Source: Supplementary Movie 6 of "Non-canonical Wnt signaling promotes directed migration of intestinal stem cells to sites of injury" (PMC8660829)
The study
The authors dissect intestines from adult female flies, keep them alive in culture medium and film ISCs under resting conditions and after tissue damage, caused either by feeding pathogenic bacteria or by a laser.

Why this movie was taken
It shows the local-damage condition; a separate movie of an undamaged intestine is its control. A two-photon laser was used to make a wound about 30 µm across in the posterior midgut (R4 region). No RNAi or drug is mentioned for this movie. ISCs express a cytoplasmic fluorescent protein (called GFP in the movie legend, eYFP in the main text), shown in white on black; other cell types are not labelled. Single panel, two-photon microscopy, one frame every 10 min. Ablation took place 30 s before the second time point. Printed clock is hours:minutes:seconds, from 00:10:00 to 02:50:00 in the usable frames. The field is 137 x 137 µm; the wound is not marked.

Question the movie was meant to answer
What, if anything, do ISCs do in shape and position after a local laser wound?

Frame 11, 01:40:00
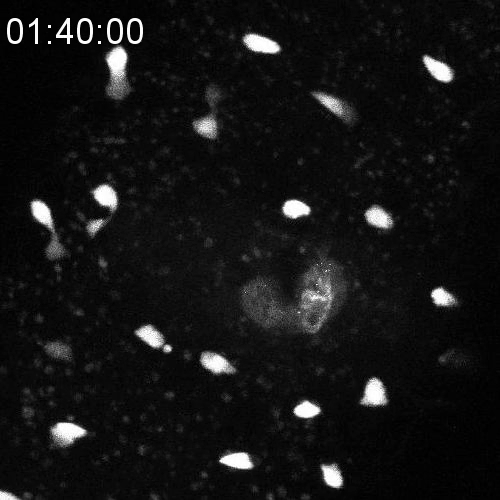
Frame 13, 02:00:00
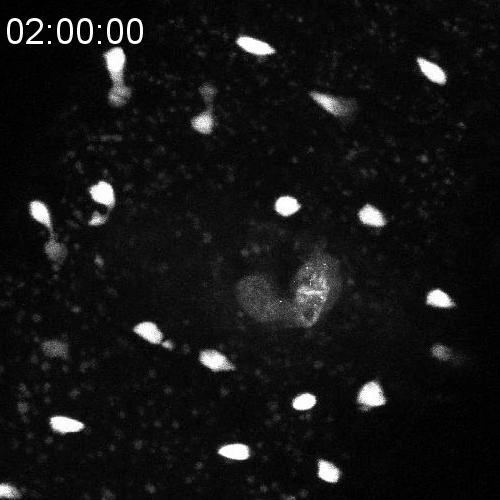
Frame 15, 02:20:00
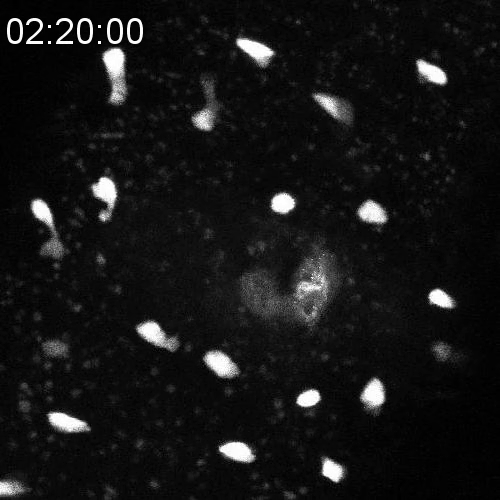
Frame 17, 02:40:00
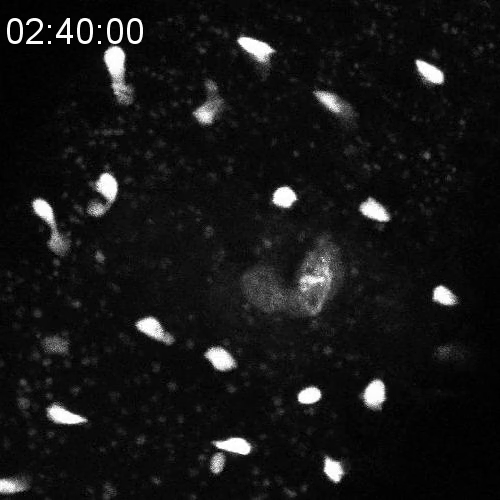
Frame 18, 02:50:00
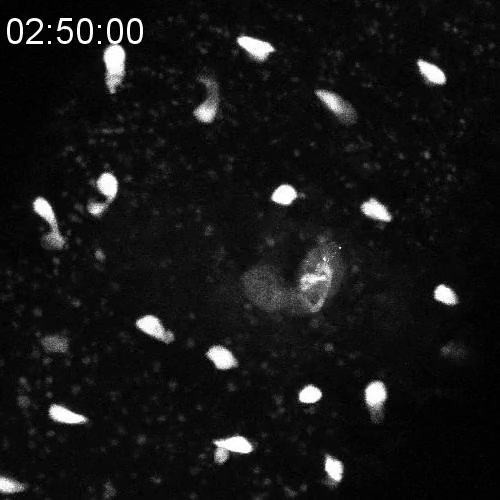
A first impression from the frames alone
An ISC body may have moved along its own process, away from the wound. Seen: from 01:40 to 02:50 the terminal knob stays roughly in place while the body moves toward it. The neck thickens and shortens, and by 02:50 the dumbbell is one comma-shaped cell. Read roughly from the contact sheets, the body shifts about 4 µm. The upper-left and upper-right ISCs at similar height shift by less than about 1 µm along that axis, and interpolating the sheet drift leaves about 3 µm unexplained. Established: some migrating cells, such as neurons, anchor a leading process and then pull the soma forward. Inference: this could be the clearest active body translocation in the movie, and it points away from the damage. It qualifies the notes' statement that no body followed its process.

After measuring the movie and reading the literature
Stem cell body's apparent move is mostly drift
A gut stem cell that seems to pull its body about 4 µm along its own arm, away from a wound, is mostly carried by shifting tissue; the 1-2 µm left over is matched or exceeded by 5 of 15 other stem cells in the same film, and the arm is not a fixed anchor.

First, what could not be tested: the film has no nuclear marker and no depth information, so whether this cell's nucleus moved, and what caused any movement, is open. The finding concerns one cell in one film.

The cell is real. After the laser wound it grows a process with a pale knob, pointing about 142° from the wound direction, and lies 52 µm from the wound centre. Between 01:40 and 02:50 its body rises 14.9 px, or 4.1 µm, and its neck thickens.

The tissue rises too. Autofluorescent specks round the cell move up about 9 px, less above it and more below, and the drift varies strongly across the field. After local registration the body keeps 1.1-1.85 µm of upward shift in all 12 settings, or 1.07-1.76 µm depending on which side's specks serve as reference. A synthetic 3 µm shift was recovered in full, and no setting found one that large in the real cell.

Is the leftover meaningful? Five of the 15 other stem cells tracked in this film have larger residuals, so it is not the clearest translocation in the movie. But the undamaged control counts against calling it pure error: only 2 of 37 cell-windows reach 1.66 µm, and 0 of 27 in the two best windows. The wounded gut therefore shows more local displacement than the undamaged one. That could be uneven tissue deformation or small real movements; these data cannot separate them.

The anchored-process part fails more clearly. In the tissue frame the tip extends, retracts and extends again by up to about 2.5 µm, and body-to-tip length fluctuates more than its net loss of about 1.4 µm. The compact body does not enter the process. I infer that the comma shape comes from a bending, thickening process plus uneven drift.

The source paper, the nearest known work, already describes stem-cell bodies translocating after protrusion in infected guts, and Movie 2's nuclear tracks show it. Near laser wounds it says most bodies do not translocate in 2.5 h, using a 3 µm criterion that this cell does not meet. Fig. 1C marks this cell's protrusion; Supplementary Fig. 2 plots the minority pointing or moving away from the wound; Supplementary Fig. 1 has no body tracks for laser wounds. 'Most' already allows exceptions, so nothing here contradicts the authors. What remains is a 1-2 µm residual in one cell.

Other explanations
1. Small genuine body advance of 1-2 µm towards the process (about 32%). For: same sign in all settings, neck thickens at the same time, undamaged cells seldom reach it. Against: 5 of 15 other ISCs in the same movie exceed it, in various directions; no nucleus or z data; below the paper's 3 µm criterion.
2. Retraction or bending of the process, making a dumbbell look like a comma. For: tip reverses f14-f17 and hooks at f18; the upper-left ISC also shortens its process by f18. It is compatible with either explanation above and is not given separate odds.
3. Tilt in z: untestable here.
4. Anchored, neuron-like pull of 3 µm or more (about 3%). Against: no setting gives more than 1.85 µm, the knob is not fixed, the body does not enter the process.

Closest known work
Nearest: PMC8660829 (source, opened). ISC protrusion followed by body translocation in infected guts, and a minority of protrusions or cells directed away from a laser wound. What is left as new is only one cell's 1-2 µm residual, below that paper's own 3 µm cut-off.
- PMC4862424 (opened): midgut progenitors extend long protrusions and occasionally reposition in ex vivo films; no body-along-process measurement in the passages read.
- PMC6874589 (opened): midgut ISCs have lamellipodia-like, mitochondria-rich protrusions; no body movement in the passages read.
- PMC11790904 (opened): in migrating neurons, leading-process extension triggers soma translocation through membrane tension; the analogy the first reader used, in another cell type and with the coupling measured.
- PMC7490296 (not opened, listing only): review of saltatory neuronal migration.

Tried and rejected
- Drift from distant neighbours: rejected, the speck field is strongly non-uniform.
- Whole-cell segmentation as body position: rejected, it mixes body and process; compact blobs at threshold 100-150 used instead.
- First neighbour comparison had a suspect 3.8 µm outlier (left dumbbell); the stricter tracker drops that cell and the rank stays 6th.
- Movie 5 frames 1-8: no cell trackable; frames 3-10: one cell only.
- Automatic reading of the authors' dots in Movie 2: rough only for red, blue, magenta and white (about 13, 9, 9, 7 µm net, not drift-corrected); yellow and green failed, cyan jumped.
- Movie 11 (Klar RNAi): opened and viewed, not measured.
- Whether other process-bearing ISCs in Movie 6 advance along their processes: not settled, as brightening processes shift the threshold centroid.

